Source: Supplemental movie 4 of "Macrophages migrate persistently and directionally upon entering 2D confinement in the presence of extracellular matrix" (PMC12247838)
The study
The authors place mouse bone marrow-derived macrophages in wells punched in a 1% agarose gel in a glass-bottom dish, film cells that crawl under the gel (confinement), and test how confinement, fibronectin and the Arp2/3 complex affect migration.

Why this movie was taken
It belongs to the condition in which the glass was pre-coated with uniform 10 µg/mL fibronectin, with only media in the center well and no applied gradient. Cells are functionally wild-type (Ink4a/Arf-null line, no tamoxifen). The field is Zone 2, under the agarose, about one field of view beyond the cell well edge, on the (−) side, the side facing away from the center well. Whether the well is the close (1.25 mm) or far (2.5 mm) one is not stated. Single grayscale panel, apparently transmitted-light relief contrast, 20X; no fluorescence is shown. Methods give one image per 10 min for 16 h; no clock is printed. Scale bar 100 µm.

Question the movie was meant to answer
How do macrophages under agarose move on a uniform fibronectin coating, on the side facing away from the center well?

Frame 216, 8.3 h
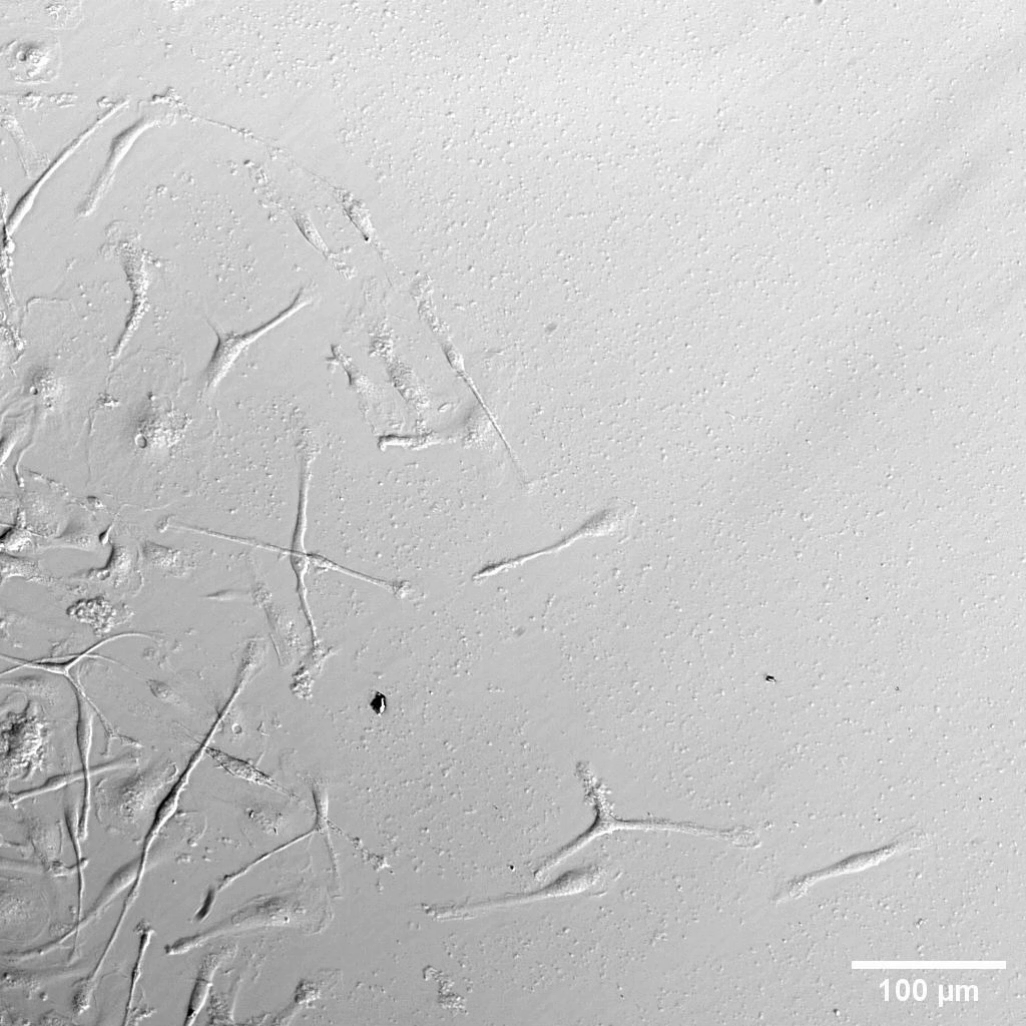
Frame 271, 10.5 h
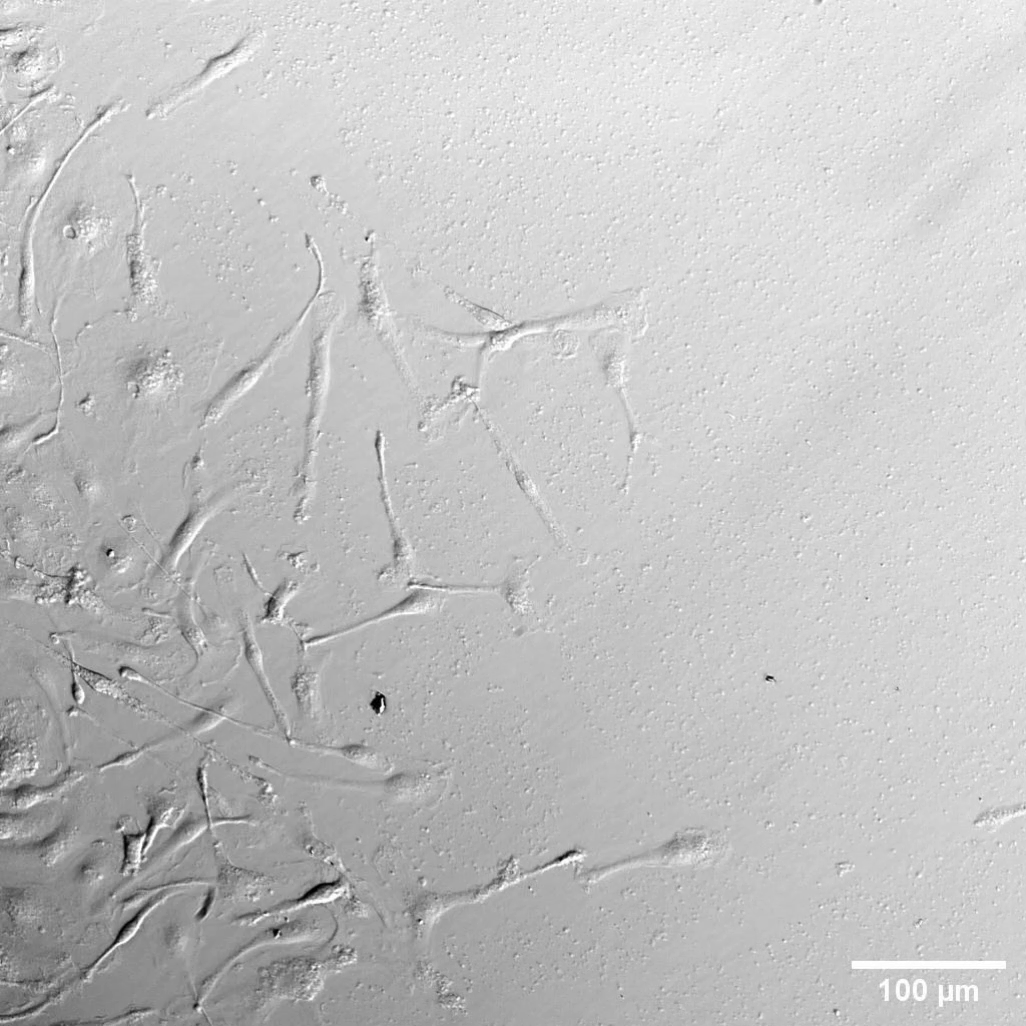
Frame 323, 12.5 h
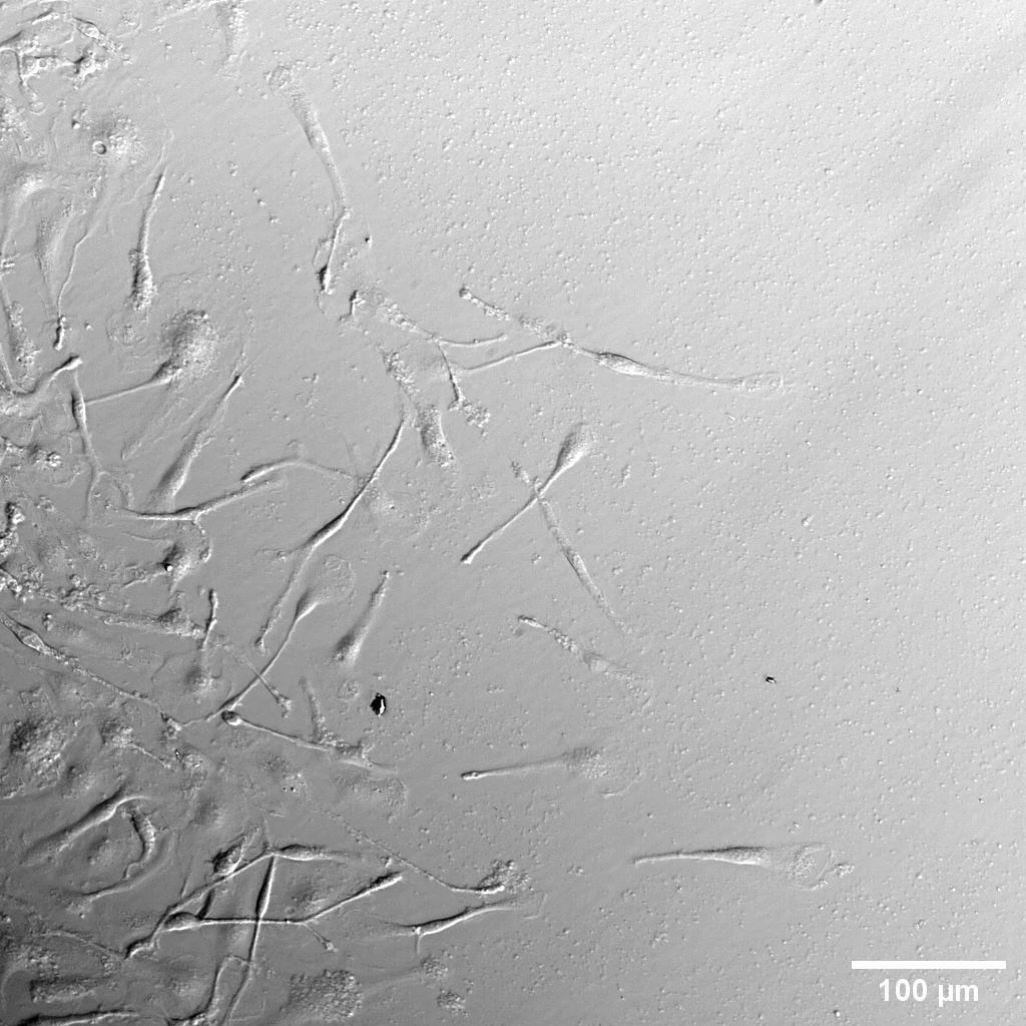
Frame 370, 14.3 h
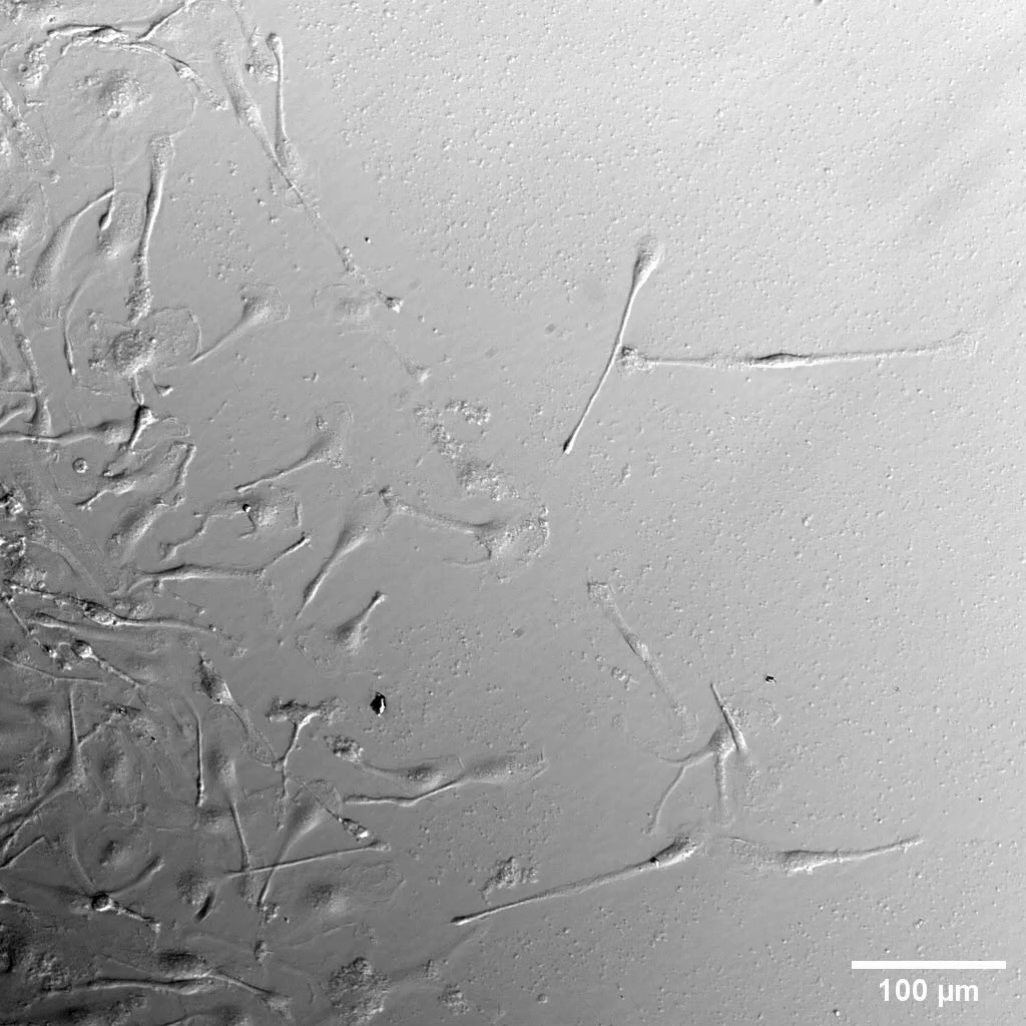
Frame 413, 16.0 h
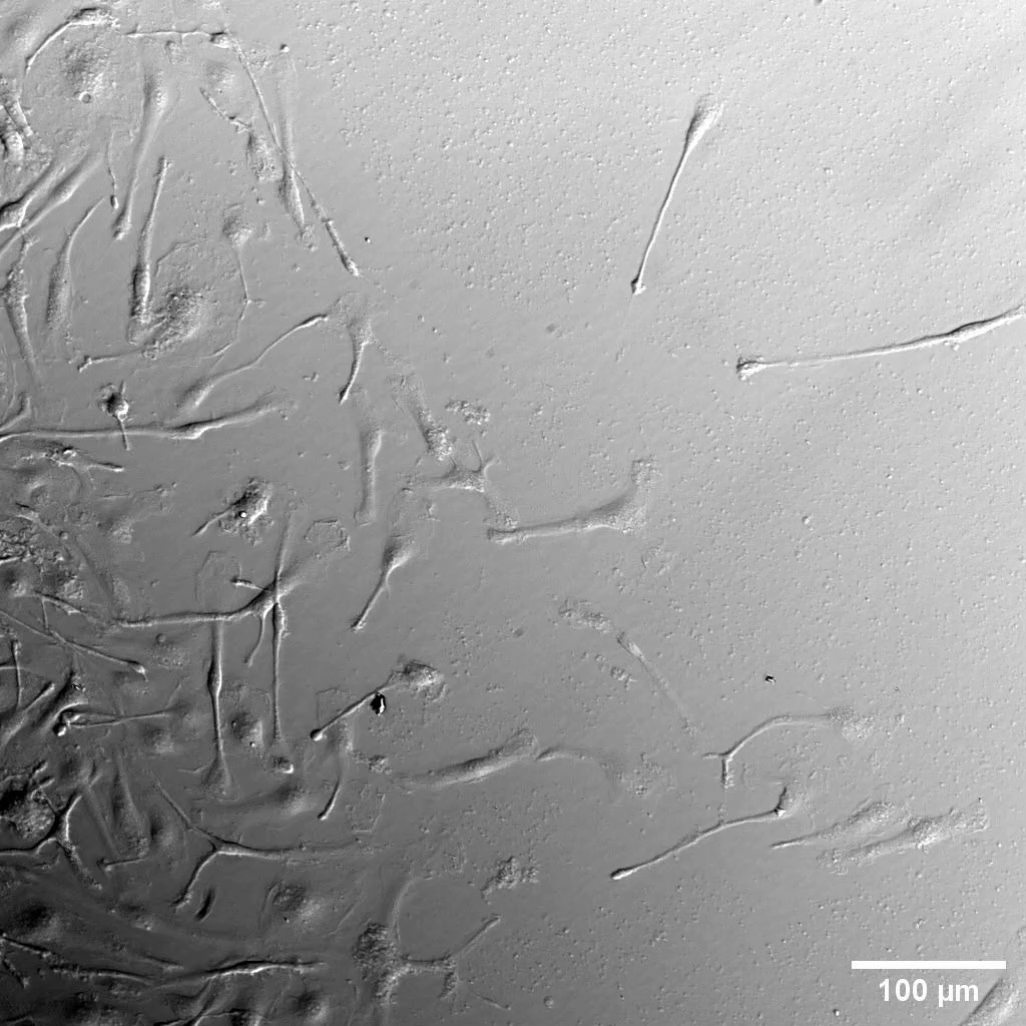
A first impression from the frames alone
A migrating macrophage may leave a small remnant behind, which the next cell meets with a ring-shaped front. In the frames, a small faint spot lies at about 9.6 h where the fast spindle cell has just passed. It stays in place at 10.0, 11.0, 11.9 and 12.3 h. At 12.5-12.8 h the next outward cell reaches it with a ring-like front, and the spot is no longer distinct at 13.2 h. This cell stalls from about 13.7 h. Migrating cells are known to shed retraction fibres, migrasomes and fragments, and macrophages take up debris. It is my inference that the spot was shed, and that it was engulfed or affected the follower. If so, pioneers could mark the ground for followers without any applied gradient.

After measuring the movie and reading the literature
Crawling macrophage sheds a fragment; next cell clears it
In one filmed case, a macrophage crawling under agarose tore off a roughly 12-micrometre piece of its stuck tail, the piece sat still for three hours, and the next macrophage crawled onto it and left at least the part of that spot we can see bare.

What could not be tested comes first: without a membrane label, engulfment cannot be proved, and with two encounters an effect on followers cannot be measured. What follows rests on one readable encounter.

A crawling macrophage must release its rear. In this movie one fails to do so cleanly. The ground was bare until the fast spindle-shaped cell's front arrived at about 7.3 h. As the cell left, its tail tip stuck (9.0-9.3 h), a thin strand linked it to the retreating cell, and the strand was gone by 9.5 h, leaving a ragged piece about 13 by 12 µm. The shedding that the first reader inferred is seen directly. The piece then sat unmoved for almost three hours (template match 0.78-0.95, drift below one pixel).

At 12.5 h the next cell's ring-shaped front touched it and ten minutes later covered it. When that cell's lower edge later drew back, the lower strip of the spot, rough with the remnant (s.d. about 19), was smooth (3-4 at 14.2-15.65 h; about 5 before any cell came). That part was removed or displaced; the upper part stays hidden. Granule clusters further forward suggest pick-up, by eye only. Against this, a template search found no carried remnant (best 0.37), and texture returned at 15.8-16 h under the cell's ragged tail.

The stronger claims weaken. Ring-shaped fronts also form on bare ground. The follower paused before contact as well, and after sliding back it advanced again. Nothing here shows that the remnant altered it.

Shedding is not isolated: a second tail remnant in this movie lasted over four hours until a cell reached it as the movie ended, and a media-3 cell left a blob: 3 followed, in 2 of 5 movies, 3 of which were only skimmed. A larger patch of unknown origin was passed and left alone. Ground crossed by the spindle cell lost most of its small specks (19.8 to 3.9 bright pixels per 1,000; unvisited 23.7 to 25.0), so clearing the remnant is unsurprising; this sweep could not be reproduced in media-3, 5 or 7, where the test was uninformative.

The parts of the paper read report migration statistics only; Fig. S2 was known by legend only. Engulfment of material left by migrating cells and clearing of debris by crawling cells are known. I judge this a real, well-resolved but ordinary event: one new instance, macrophage to macrophage under agarose.

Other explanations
1) Pre-existing debris uncovered by the passing cell: excluded by bare ground to 7.2 h and the strand and rupture; ~2%.
2) Swept, smeared or flattened by the second cell, not engulfed: not excluded; ~28%. The failed search for a carried remnant fits this as well as digestion.
3) Intact beneath the cell: excluded for the lower half by the bare strip (s.d. 3-4 versus 19), not for the upper half; ~8%.
4) Decayed on its own at that moment: it was unchanged until the image of contact and a second remnant lasted over 4 h untouched; ~3%.
5) True migrasome: a ragged ~12 µm piece is larger than the usual few-µm vesicle (general knowledge); retraction-tail fragment fits better; untestable without a label.
6) Remnants attract, turn or stall followers: 2 of 3 followed tail remnants were reached by a cell, with no chance level measured. A third static patch in the main movie (~28 µm, origin not established) was passed at about 20 µm and left intact to the end. The pause also occurred before contact. ~8%.

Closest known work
Nearest: PMC11473597 (opened; migrasome review): what migrating cells leave behind is ruptured or engulfed by other cells; engulfment documented in L929 fibroblasts, mouse macrophages listed as producers. Same: shed at the rear, stays put, met by another cell. Differs: here a ragged ~12 µm tail piece, unlabelled, macrophage to macrophage, under agarose.
PMC5691206 (opened): spreading cell aggregates clean the substrate of particles and phagocytose cell debris. Same: clearing by crawling over. Differs: cohesive aggregates and added particles, not a pioneer's fragment.
PMC12822405 (abstract only): tumour-cell migrasomes taken up by macrophages. PMC3808352 (abstract only): defective uropod retraction in neutrophils.
Left as new: one followed case, from tearing to clearance of the visible part, between two macrophages under agarose.

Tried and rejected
Automated front tracking of the follower failed: it jumped to the scale bar and other cells; only the kymograph image was used. Automatic search for new static spots mainly returned background specks, so no shedding rate is given. Search for the remnant carried forward after contact was negative (best match 0.37). Speck clearing did not replicate where tried: in media-3, 5 and 7 unvisited ground itself was unstable (correlation 0.10-0.23) and specks in visited ground rose rather than fell (media-3 0.7 to 6.1; media-7 0.3 to 0.6; media-5 1.4 to 2.5 per 1,000), so the test is uninformative there. A strip trailing a cell in media-3 looked like a remnant but moved on with the cell, so it was not counted. Steering could not be tested with two encounters.

